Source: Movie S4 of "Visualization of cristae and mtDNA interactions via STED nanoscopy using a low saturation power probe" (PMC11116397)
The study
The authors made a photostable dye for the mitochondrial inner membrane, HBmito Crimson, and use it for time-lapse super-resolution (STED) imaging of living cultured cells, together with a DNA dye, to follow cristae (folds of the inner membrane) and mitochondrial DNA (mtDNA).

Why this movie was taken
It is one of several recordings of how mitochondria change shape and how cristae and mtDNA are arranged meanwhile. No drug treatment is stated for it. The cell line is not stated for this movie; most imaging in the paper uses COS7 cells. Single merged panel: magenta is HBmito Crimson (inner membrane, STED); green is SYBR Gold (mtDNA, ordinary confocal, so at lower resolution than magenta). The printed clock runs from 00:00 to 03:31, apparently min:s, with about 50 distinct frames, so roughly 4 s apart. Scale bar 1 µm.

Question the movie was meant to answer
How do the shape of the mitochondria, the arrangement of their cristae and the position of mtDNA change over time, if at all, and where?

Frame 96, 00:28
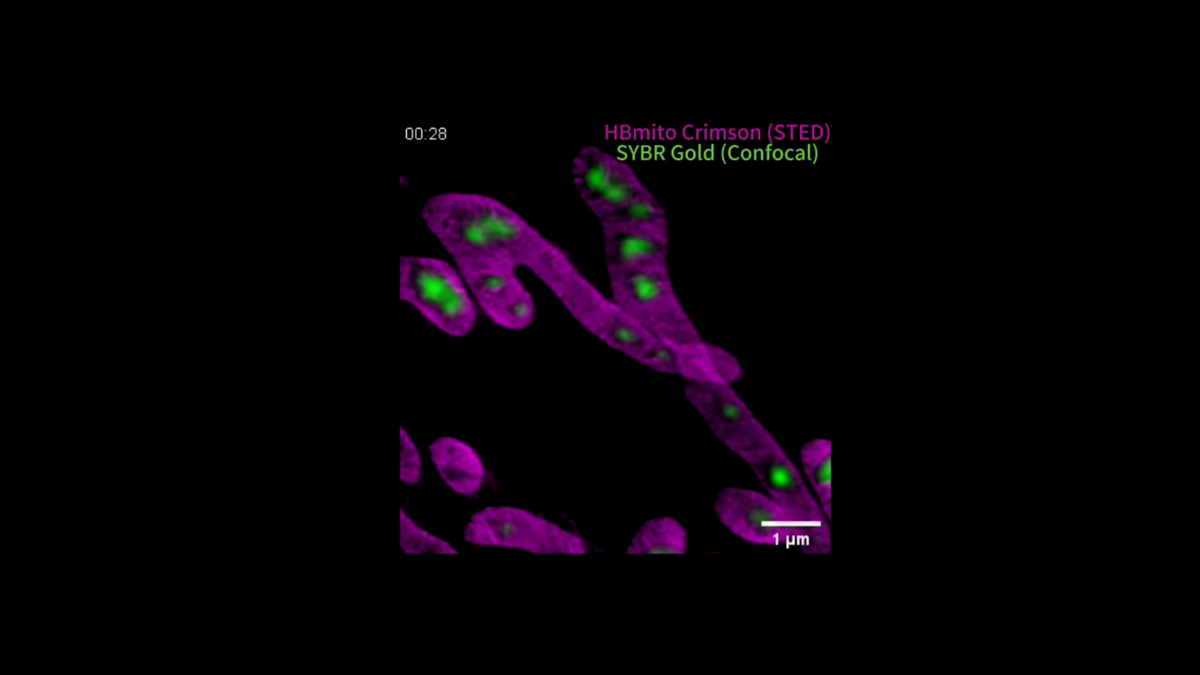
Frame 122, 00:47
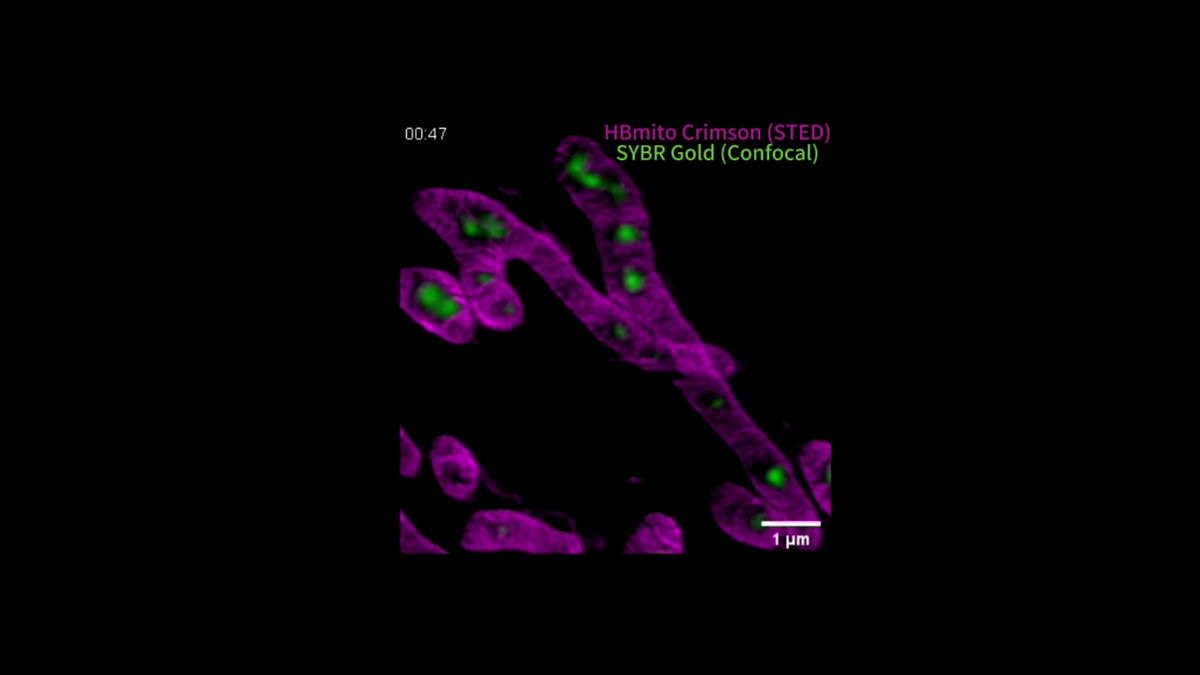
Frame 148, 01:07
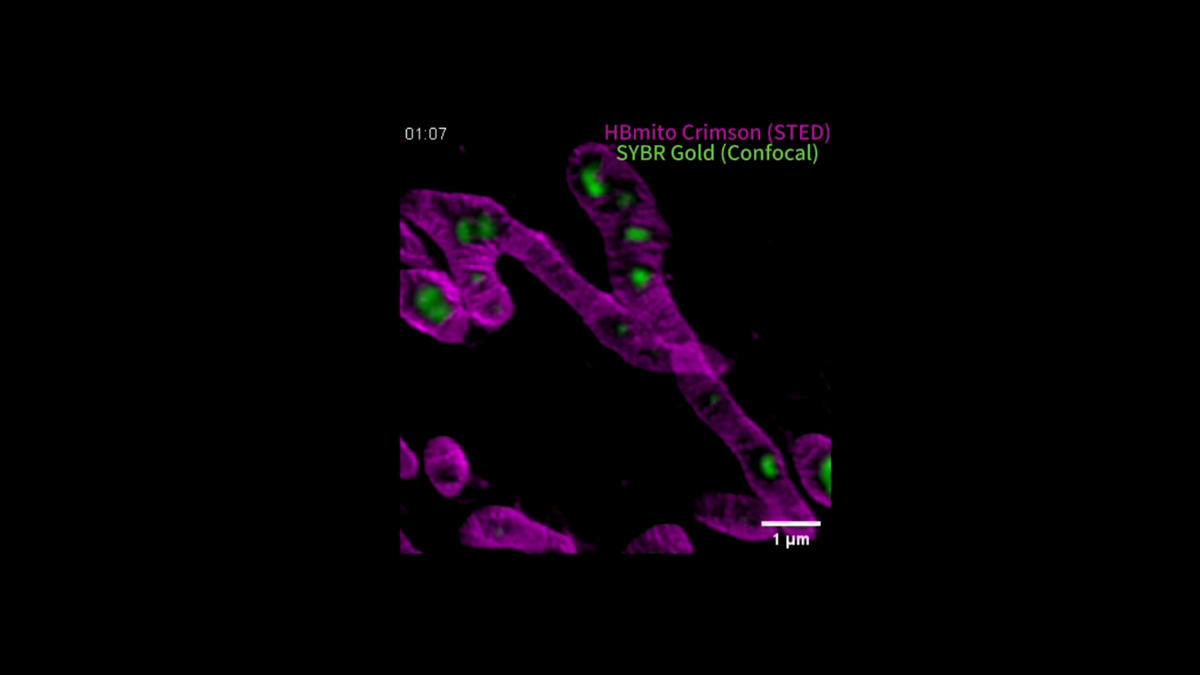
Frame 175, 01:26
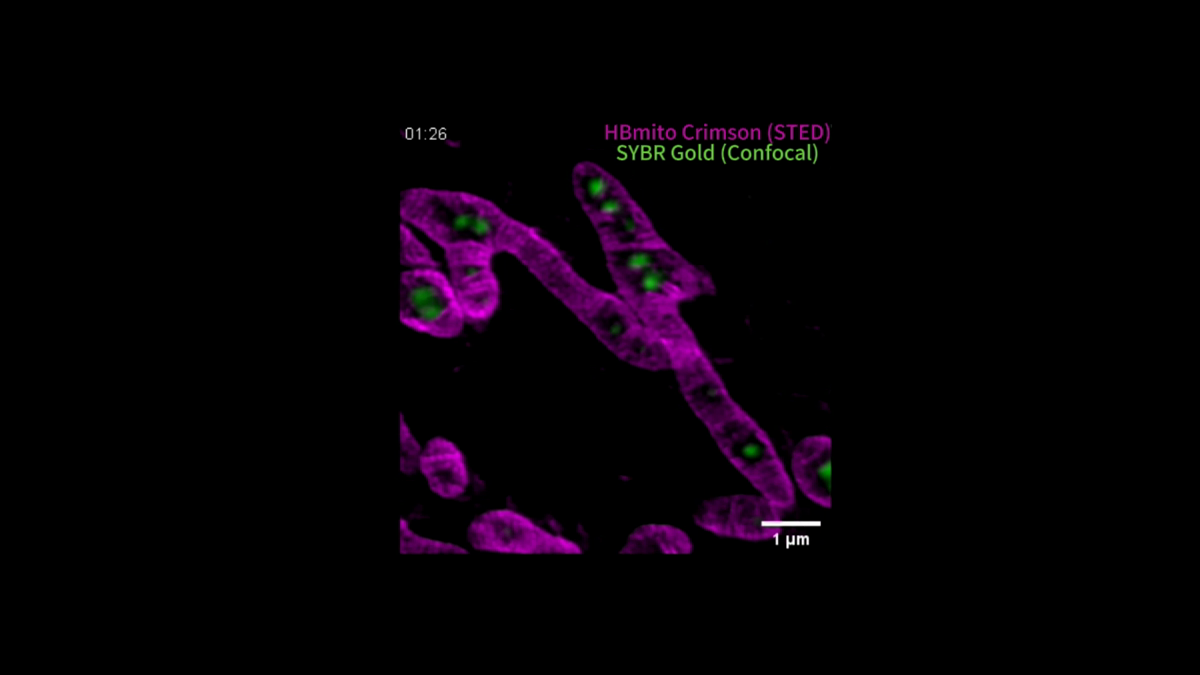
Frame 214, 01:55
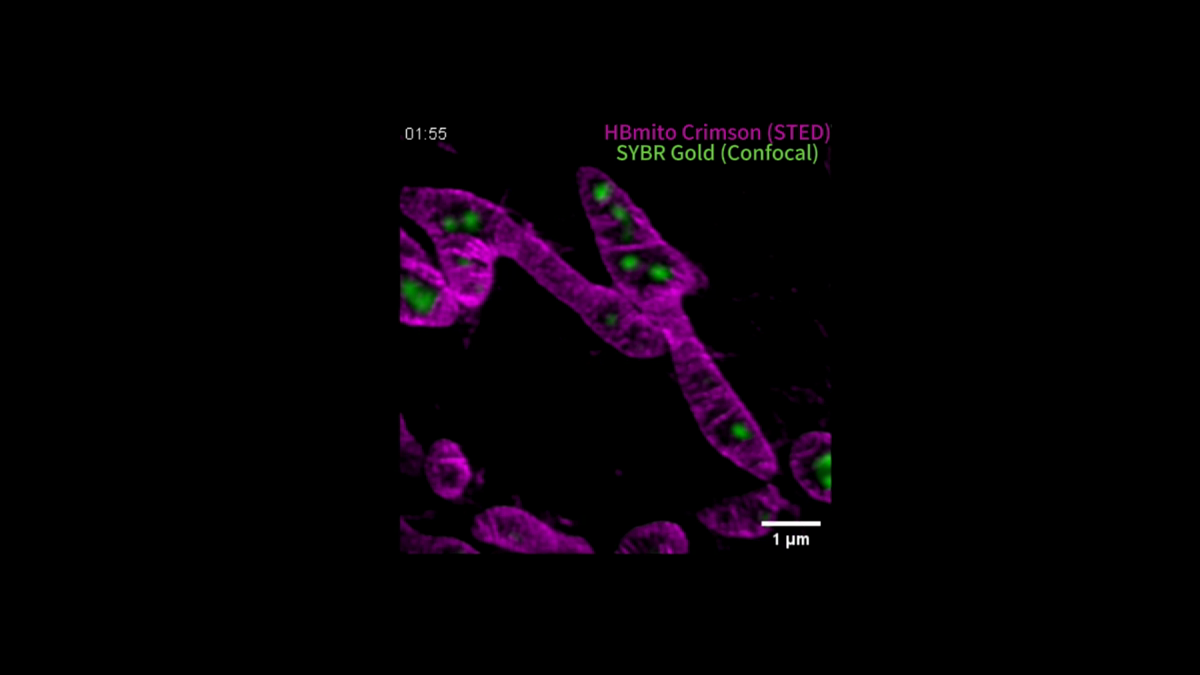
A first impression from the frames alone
Cristae clear locally between two nucleoids in the same step that a branch spike appears. Seen: at 01:07 the flank bulges beside a nucleoid. By 01:16 a spike stands there, and the membrane between the two nucleoids has fallen from about 0.8 to 0.4 of the average (0.3 by 01:26). Their two cristae-poor pockets have joined into one. Cristae elsewhere in the tubule remain. Known: membrane tubules are often pulled out near nucleoids. Inference: local crista removal, or loss of crista-junction anchoring, may soften the inner membrane so a branch can form there. Alternatively, the pull may flatten cristae into the new wall, since lost crista area could supply the spike's membrane. The background does not predict either. The sampling cannot order the two events.

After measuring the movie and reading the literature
Inner folds rearrange where a mitochondrial branch sprouts
In one recorded event, a side branch sprouted from a mitochondrion while two DNA clusters at its base moved closer and the inner folds between them thinned, most likely because the folds shifted aside, a rearrangement the source paper already describes.

What cannot be tested comes first. This is one branching event, imaged in one plane every 9.6 s. Neither the order of clearing and sprouting nor their cause can be read from it, and 0 of 4 other movies opened contain an emerging branch.

The observation itself is real. From 01:07 to 01:16 a spike appears beside two mtDNA nucleoids. The inner-membrane signal in the middle of the gap between them falls from 0.97 to 0.47 of the local mean, then to 0.37 at 01:26, and the dark pockets join. A crista band remains beside the upper nucleoid at 01:16. The signal had drifted down, unevenly, before the spike, and cristae thinned across the whole field over the first minute.

The first reader did not mention that the nucleoids approach: 0.74 um apart at 01:07, 0.58 at 01:16 and 0.42 at 01:26. Nucleoids normally lie in crista-poor voids, so approach should merge their voids. In this movie and S5, close pairs do have poorer gaps; in S3 and S6 the trend is weak and not significant. At 01:26 our pair is typical for its spacing. At 01:16 it is not: 0 of 52 spacing-matched pair-frames, which are not independent, was as low. Approach therefore explains only part of the change.

Cristae seem moved rather than removed. A bright patch appears at the spike base and a dense band above the upper nucleoid. In a window that follows the nucleoids, integrated signal rises 43% and area 15% in the step; across the tubule's full width between the nucleoids, density rises from 0.64 to 0.74. A fixed window agrees. Against this, the crista-poor share of the following window returns to 0.29-0.37 within 30 s, and focus or tilt could contribute to both changes. Nothing here shows that clearing softens the membrane. Unfolding of cristae into the spike wall remains possible.

The source paper describes the event: cristae at the extension site remodel rapidly, their number at the branch point falls, and mtDNA gains room to move. Fig. 4d sets 01:07 and 01:16 side by side, and Fig. S13b compares the cell with known dynamic tubulation. KIF5B-driven branches near nucleoids were known. What is left is the timing and the nucleoid approach in a single event. The observation is confirmed, its mechanical interpretation is not supported, and the finding is in the source paper.

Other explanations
1. Crista removal or junction loss softens the membrane and permits the branch (first reader), about 5%. For: gap low for its spacing at 77 s; crista-poor fraction had risen before the spike (0.27 to 0.37; 0.19 to 0.33). Against: no net loss in the step. Order cannot be tested.
2. Cristae unfold into the spike wall, about 12%. For: area rises 15-16% in that step, bright wall at the base. Against: signal rises more than area; surface area not measurable in one plane.
3. Tilt, focus or overlap changes, about 12%. For: single plane; tubules overlap and shift, and the signal rise itself could come from focus. Against: neighbouring cristae stay sharp and the void lasts to the end.
4. Photodamage-like thinning as sole cause, about 6%; likely as background. For: field-wide crista-poor fraction rises 0.15 to 0.25 before the spike. Against: it has levelled off when the gap drops.
Percentages are judgement.

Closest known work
PMC11116397 (source, opened): same movie, event and crista decrease; lacks timing and measurement. This is the nearest.
PMC7478960 (Qin 2020, passages read): KIF5B-driven tubulation, nucleoids in the new tubules, Mic60 linking nucleoids to Miro1; cristae not resolved, according to the source paper.
PMC6712041 (Stephan 2019, passages read): crista groups separated by voids occupied by nucleoids; no branch formation in the passages read.
PMC11385563 (commentary, passages read): repeats the matrix-filled void at branch points.
PMC12211560 (passages read): cristae membrane area correlates with elongation; unbranched mitochondria only.
Left as new: only the within-10-s timing and the nucleoid approach, in one event.

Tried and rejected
Spliced or repeated frames: held images, real change between two of them. Saturation: 0.3-0.4% of masked pixels. Bleaching: field mean 67 to 69 across the step. First crop missed the tubule. Pair list of a check included overlaps and intervening nucleoids, so a check excluded the latter. Fixed window is weakened by the tubule sliding, so repeated with a nucleoid-following window, which includes the bright spike base and may still catch some neighbouring tubule. My earlier statement that S3 and S6 also show poorer gaps between close nucleoids was withdrawn: weak and not significant there.

